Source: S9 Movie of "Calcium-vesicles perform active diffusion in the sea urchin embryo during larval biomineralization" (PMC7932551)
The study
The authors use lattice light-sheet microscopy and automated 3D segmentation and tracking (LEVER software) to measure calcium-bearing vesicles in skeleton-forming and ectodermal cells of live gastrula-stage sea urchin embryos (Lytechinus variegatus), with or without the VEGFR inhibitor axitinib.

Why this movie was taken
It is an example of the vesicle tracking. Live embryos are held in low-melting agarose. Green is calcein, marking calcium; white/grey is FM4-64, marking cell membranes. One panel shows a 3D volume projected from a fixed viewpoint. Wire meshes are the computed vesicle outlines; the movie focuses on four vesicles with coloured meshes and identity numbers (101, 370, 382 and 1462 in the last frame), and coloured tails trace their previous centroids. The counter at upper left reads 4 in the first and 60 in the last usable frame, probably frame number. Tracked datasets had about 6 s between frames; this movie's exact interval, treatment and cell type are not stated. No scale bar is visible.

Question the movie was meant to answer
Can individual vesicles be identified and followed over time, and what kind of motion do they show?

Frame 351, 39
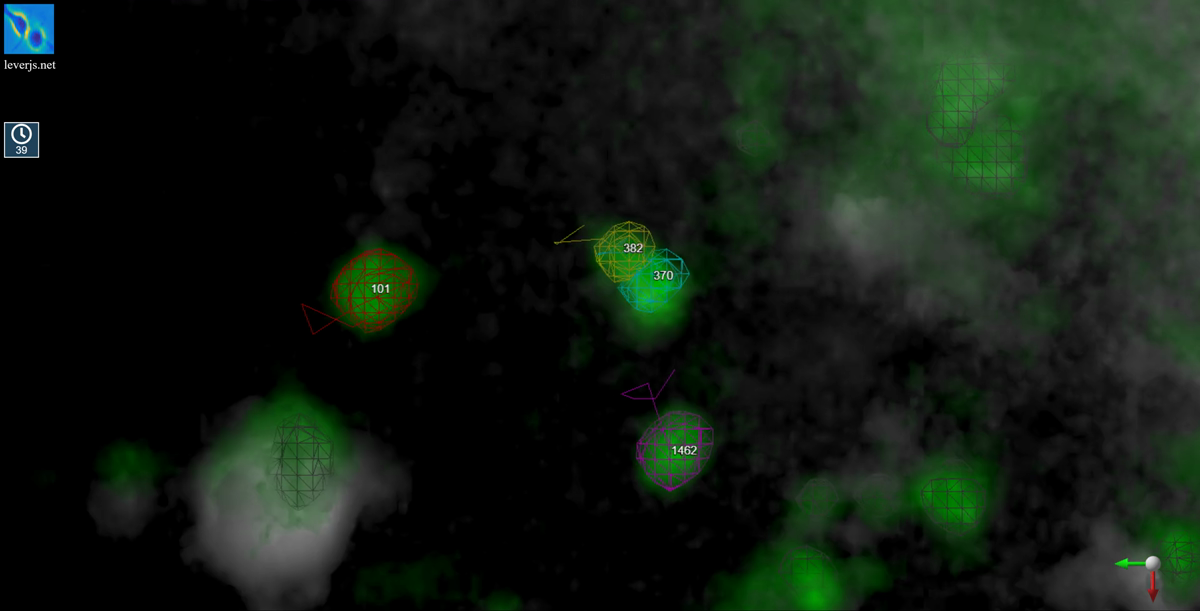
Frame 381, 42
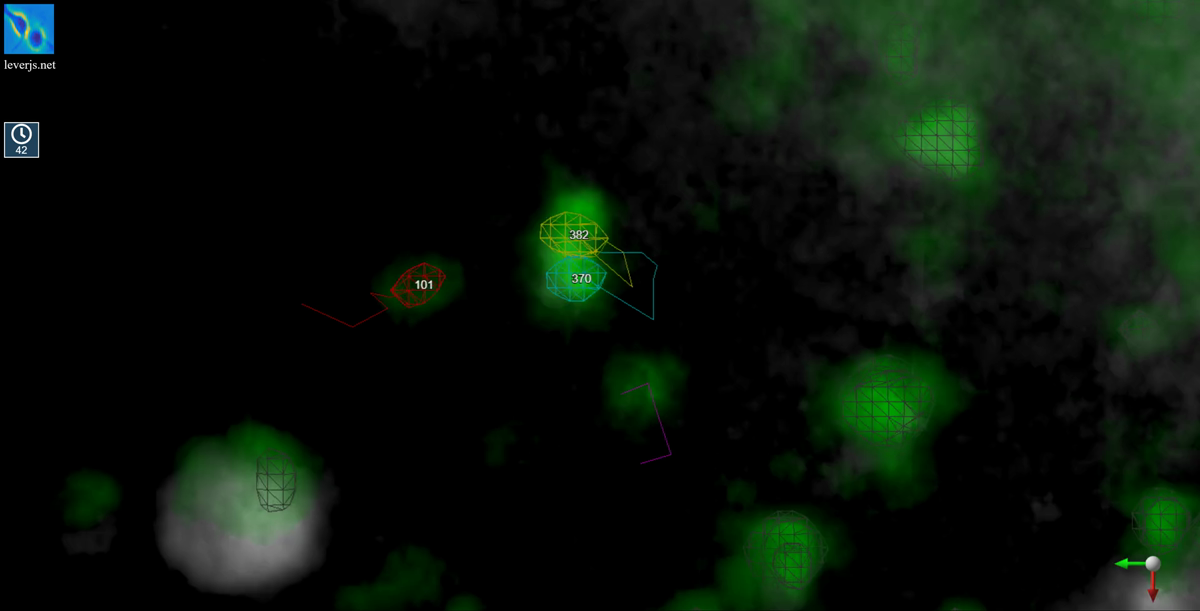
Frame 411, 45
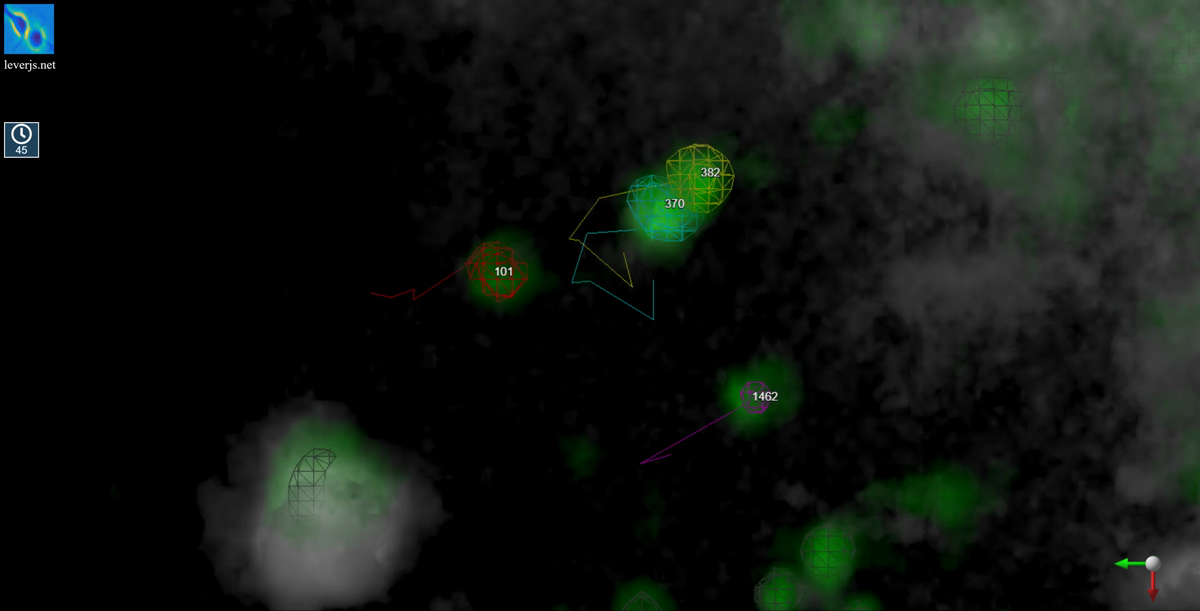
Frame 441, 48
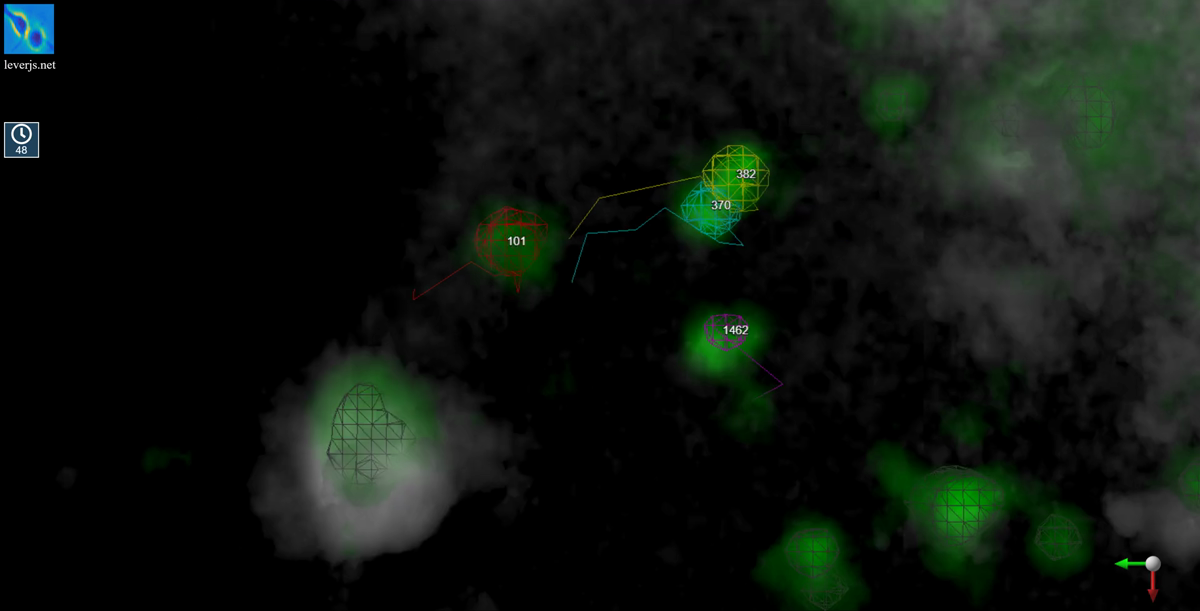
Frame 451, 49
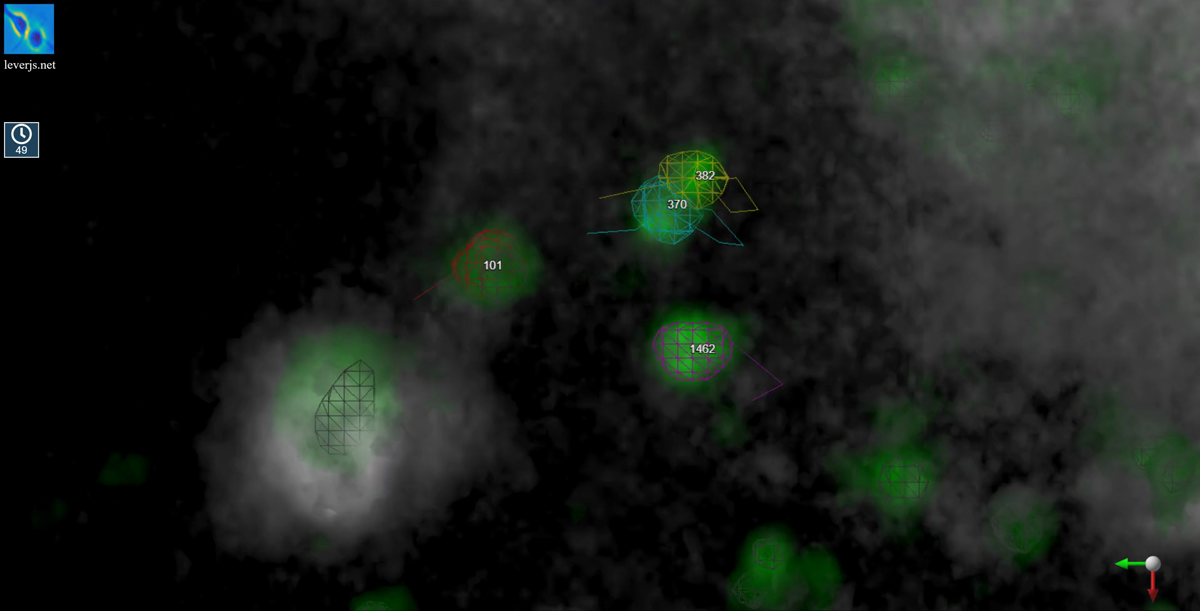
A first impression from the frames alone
The 370-382 doublet swings by about a quarter turn in one episode, opposite to the small turn of its neighbours. Seen: from clock 10 to 39 the numbered 382 stays on the 101-facing side of 370, with an axis varying by only a few tens of degrees. Between clocks 39 and 45 it passes across the side away from 1462 to the side facing away from 101, about 100 degrees, and it mostly keeps the new orientation range to clock 60. Directions from 370 to 101 and to 1462 turn only about 20 degrees, in the opposite sense. Inference: either a linked pair pivots locally, vesicle 382 crosses over 370, or the number 382 moves to a third vesicle (it is missing at clock 44). Simple shared drift does not produce a counter-turn. Each option would be informative, because the pair's apparent tether depends on it.

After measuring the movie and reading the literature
Two close calcium vesicles slowly swing around
In one movie of a living sea urchin embryo, one pair of calcium-filled vesicles lying side by side kept a nearly steady orientation, then turned by roughly 100 degrees over about six frames while staying close together, and later swung part of the way back.

First, the limits. This is one vesicle pair in one movie, seen as a rendered projection. The test that would decide vesicle identity, following both vesicles in the raw 3D volumes, could not be run, and the other movies opened cannot show such pairs.

Two calcium vesicles, 370 and 382, lie side by side from about clock 10. The direction from 370 to 382 falls smoothly from 139 to 42 degrees between clocks 39 and 45. The long axis of the calcein body, measured without label positions, turns the same way: 130, 125, 103, 87, 68, 43, 43 degrees (method checked). At clock 44, when the tracker drops 382, a second lobe is still present where the turning pair should have it. The lobes never collapse together, which speaks against one vesicle crossing the other.

Two parts of the first description fail. It was not a single lasting change: the axis swings back by about 60-70 degrees at clocks 49-53, and the labels then separate at 54-56 as a third dim vesicle appears. And the neighbours' opposite turn, 19 degrees each, is small beside scatter of 9-12 degrees per frame. What holds is that no reference direction shares the swing, so shared drift or scene rotation does not explain it.

I favour a local pivot of the pair (about 65%). The 370 side is the brighter lobe in 24 of 24 measured clocks before the swing and 5 of 6 during it, though only 5 of 8 after. The main rival, the number 382 moving to a third vesicle (about 27%), is not excluded: at clocks 42-43 a third blob improves the fit more than at nearly all other clocks, and the doublet is brightest. Changing display scaling, and an ordinary mismatch between mesh and lobe (14 of 36 other clocks as large), weaken that evidence.

The step size is ordinary. From the paper's diffusion coefficients I estimate 14-19 degrees per frame at an estimated spacing of 0.6 um, against about 16 seen. A random walk from the pair's other steps gives such a swing somewhere in 30% of runs, but in 1.5% for one chosen window, and never from the quiet steps before clock 38. So the axis seems to have loosened; this comparison is post hoc, and its cause, like any tether, is untested.

The paper's text and the figures opened do not report pair orientation. Cargo rotation is already known in other cells, most closely with two-particle phagosome probes. What remains is one ordinary-sized example in a new setting.

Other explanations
1. The number 382 passes to a third vesicle at clocks 42-45: about 27%, not excluded. For: a bright lobe lies about 20-25 px beyond the centre of label 382 at 42-43. A third blob improves the fit unusually at both clocks (rms ratio 1.38 and 1.32; only 2 and 3 of 41 other clocks do as well; median 1.16). Doublet green is highest there (969 and 916, against 467-791 at clocks 38-41 and 44-46), while 101 is not brighter. Against: the lobe-to-label mismatch itself is ordinary (14 of 36 other clocks are as large). Display scaling changes (median background about 20 to 0 between clocks 41 and 42). The axis turns smoothly before, during and after.

2. 382 crosses over 370: about 3%. Separation would collapse; it does not.

3. Whole-field or cell rotation, or drift: about 3%. Reference directions shift by about 20 deg or less between clocks 39 and 45, none clockwise about 370.

4. Segmentation or rendering artefact alone: about 2%. The calcein axis turns without use of label positions.

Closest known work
Nearest opened: PMC9512794 (passages). It follows 1 um phagosome cargo in translation and rotation in macrophages, with orientation read from a two-particle 'snowman' axis. Same: orientation of a micrometre-scale pair axis in a living cell. Different: engineered cargo inside one phagosome, not two native vesicles.

PMC5638882 (opened, passages): gold-nanorod cargo shows quiet and rotating periods; similar pattern, different object, scale and cause.

PMC7932551 (opened): same vesicles and diffusion, translation only.

Seen as search results only: PMC9767927 (kinesin-driven nanorod rotation), PMC5688094 and PMC6125338 (active diffusion; myosin-II and vesicle fluctuations).

Left as new: a single example of two native calcium vesicles in a sea urchin embryo pivoting as a pair. Six searches found no report of it, over open titles and abstracts only.

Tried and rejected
Repeated or spliced frames. Display scaling as the cause of the turn: it changes brightness, not angle. Rigid scene rotation. Crossing. Integrated calcein to count vesicles at clocks 42-43: raised, but confounded by display scaling. Three- against two-blob fits over 43 clocks: came out partly against my reading, since clocks 42-43 are among the few that favour a third blob, though clocks 25 (1.71) and 47 (1.88) favour it more. Lobe brightness as an identity mark: good to clock 45, weak afterwards.

